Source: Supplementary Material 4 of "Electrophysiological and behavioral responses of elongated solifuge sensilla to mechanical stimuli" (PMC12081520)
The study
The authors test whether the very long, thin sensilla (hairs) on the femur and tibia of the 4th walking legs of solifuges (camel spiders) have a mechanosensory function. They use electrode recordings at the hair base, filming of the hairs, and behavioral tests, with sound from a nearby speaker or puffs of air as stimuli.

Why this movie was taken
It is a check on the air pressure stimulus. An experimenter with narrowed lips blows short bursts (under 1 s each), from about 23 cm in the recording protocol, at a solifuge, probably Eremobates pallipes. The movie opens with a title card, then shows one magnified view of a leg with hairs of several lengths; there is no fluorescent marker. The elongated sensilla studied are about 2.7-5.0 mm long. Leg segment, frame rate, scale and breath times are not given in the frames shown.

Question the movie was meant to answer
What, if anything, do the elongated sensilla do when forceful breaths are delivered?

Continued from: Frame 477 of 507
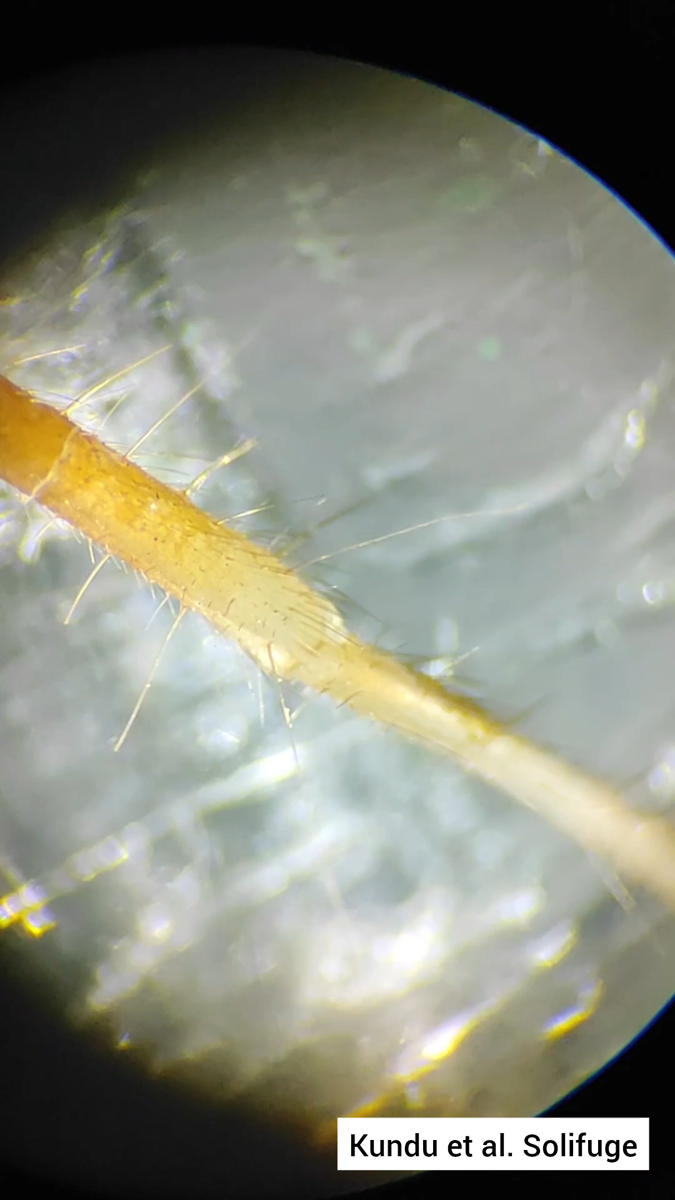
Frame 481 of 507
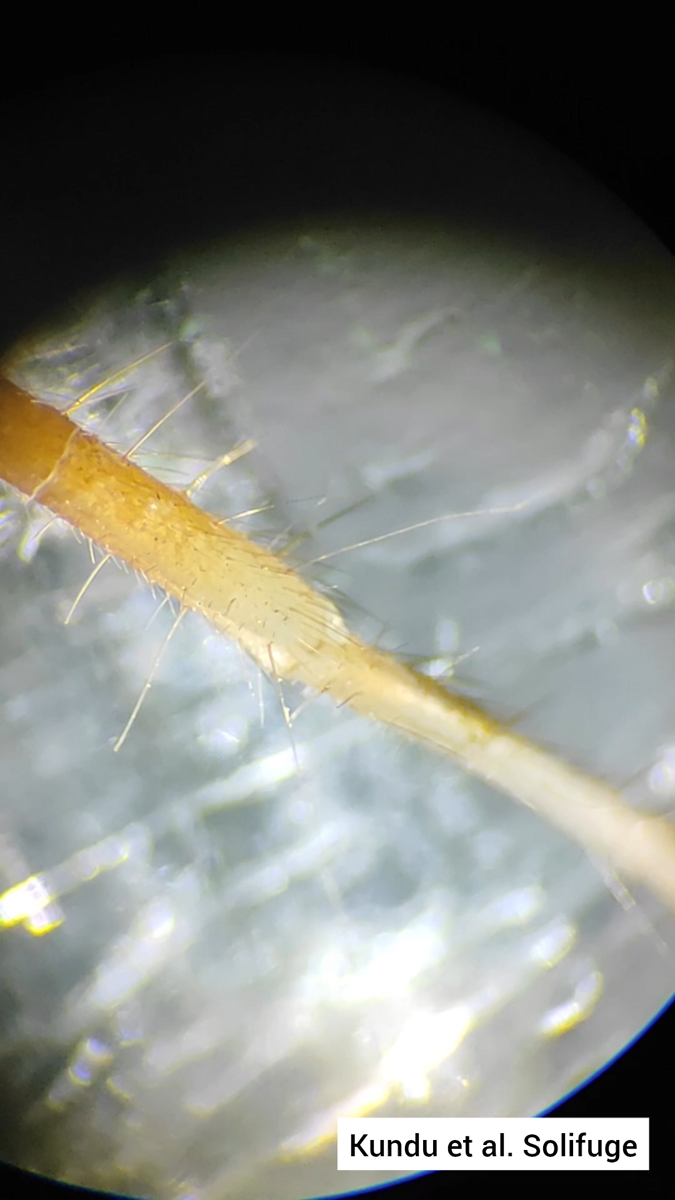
The elongated sensilla stay close to rest, with no new deflection through 481, so the sockets are probably still holding both shafts under little drag. The upper shaft keeps the angle and slight curve it has had since about 470. The fine thread beneath the joint, probably the lower sensillum, is steep and may be gaining the last fraction of a degree, about 0.3 degrees over these frames, in the same direction as its recoil. Such a small, slow drift fits a socket whose cuticle is viscoelastic as well as springy, although very weak residual air movement would look the same. The mid-length underside hair stays straight and single while the leg and stout bristles hold still.

More of the pale, slender hair under the narrower segment can be followed as the lit field shifts, but its slant does not change, so this is not a swing. The stillness fits a pause between breaths or the end of the series, and does not tell us whether the neurons are silent.

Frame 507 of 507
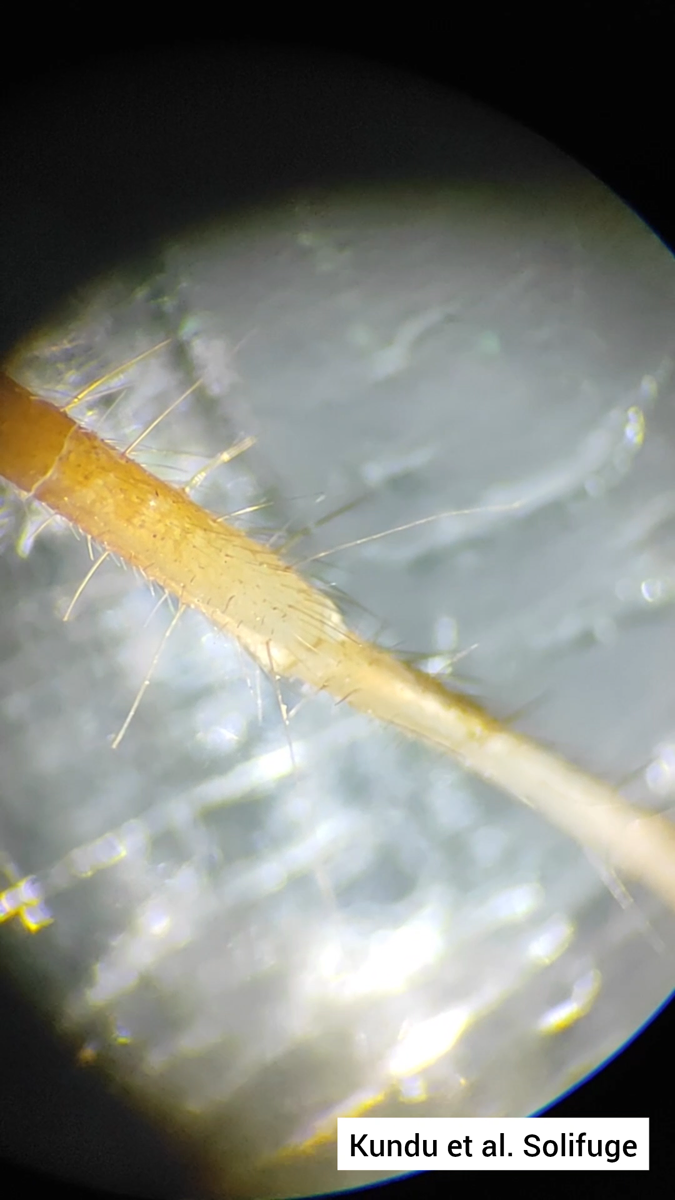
The elongated sensilla end the movie essentially at rest. The upper shaft keeps its angle and slight curve from 481 through 507. The fine thread beneath the joint, probably the lower sensillum, creeps about 1 degree more upright over the same frames, toward the stance it held in the longest earlier pauses. The mid-length underside hair remains straight and single, and the leg and stout bristles hold still apart from a tiny shared shift. This release has now lasted about 40 frames, longer than any earlier one, so the breaths have probably stopped.

The long calm strengthens the case that airflow drove both the large swings and the quiver, since neither appears without it: the frame-to-frame jitter of about 2 degrees in the held tilts is now below a tenth of a degree. The lower socket shows no lasting set after many bursts, but its last few degrees of recovery are slow, so its return is not purely springy or the air is slow to become still.

Across the movie, forceful breaths repeatedly tilt the lower long hair 20 to 30 degrees toward the leg tip while stout bristles tilt 4 degrees or less, and elastic recoil probably resets it. That meets the mechanical requirement for a flow sensor. Whether this movement opens channels and makes neurons fire must come from the recordings.

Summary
A solifuge's elongated sensillum works as a light lever. Moving air drags on the long, thin shaft, the shaft tilts, and elastic cuticle, probably at the socket, returns it when the flow drops. Two such hairs stand on opposite sides of the leg near a joint. After the title card (frame 1), the lower hair is near rest at 93. At 101-103 it swings about 20 degrees toward the leg tip while the upper one leaves view, probably tilted out of focus. About twelve pushes follow one another, with releases from near 126, 144, 187, 216, 275, 319, 347, 378, 400, 421 and 462; the one after 293 is only partial. At about 30 frames per second, taken from the authors' companion angle plot of the same footage, a push lasts from roughly 0.1 s to 1.4 s (229-271). The lower hair tilts 20-30 degrees, a mid-length hair usually 2-8 and stout bristles 0-4. Air, sockets and nerve activity are not seen directly.

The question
The movie clearly answers the mechanical question, assuming the hair movements follow the breaths. Elongated sensilla are tilted, held, quiver and spring back, repeatedly, while the leg holds still. The best evidence is the swing at 101-103, the abrupt return at 124-126, the short complete pushes at 138-141 and 413-420, the release at 457-465, and the calm at 467-507. The answer is only partial on cause and size: breath times are not marked, no scale is given, angles are projected, and motion toward or away from the viewer is hidden. The movie does not show whether neurons fire or whether the animal uses this signal.

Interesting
First, response differs by hair type, and not in fixed proportion. In the push at 413-419 the lower long hair tilts almost 20 degrees while the mid-length hair moves 1-2; at 164-184 the long hair gains only about 5 degrees more but the mid-length hair moves about 8. The longest hairs may approach their limit in flows that shorter ones only begin to feel, so the leg could cover a range of strengths. I am confident of the difference, less of its cause, since jet direction may vary. Measured jets and force probes on single hairs would separate these.

Second, the lower hair jitters by about 2 degrees from frame to frame about a held tilt (231-262), and by less than a tenth of a degree in calm (482-507). Unsteady flow or shaft resonance could add a ripple to steady load. The jitter is too fast for this frame rate to give a frequency. High-speed filming in steady and pulsed flow, with base recordings, would test this.

Third, loading and recovery differ in speed. Many pushes tilt the hair within one to three frames, while the return has a quick part followed by a slow creep of the last 3-5 degrees over about 0.3-0.5 s (146-160, 274-288), and no overshoot is seen in the long pauses. A brief gap (379-382) leaves it about 4 degrees short of rest. A damped, viscoelastic socket could do this, as hair models assume [PMC8941402], but slowly fading breath could too. Confidence is high for the creep, low for its cause. Step deflections released in still air, in fresh and detached legs, would test whether it belongs to the socket.

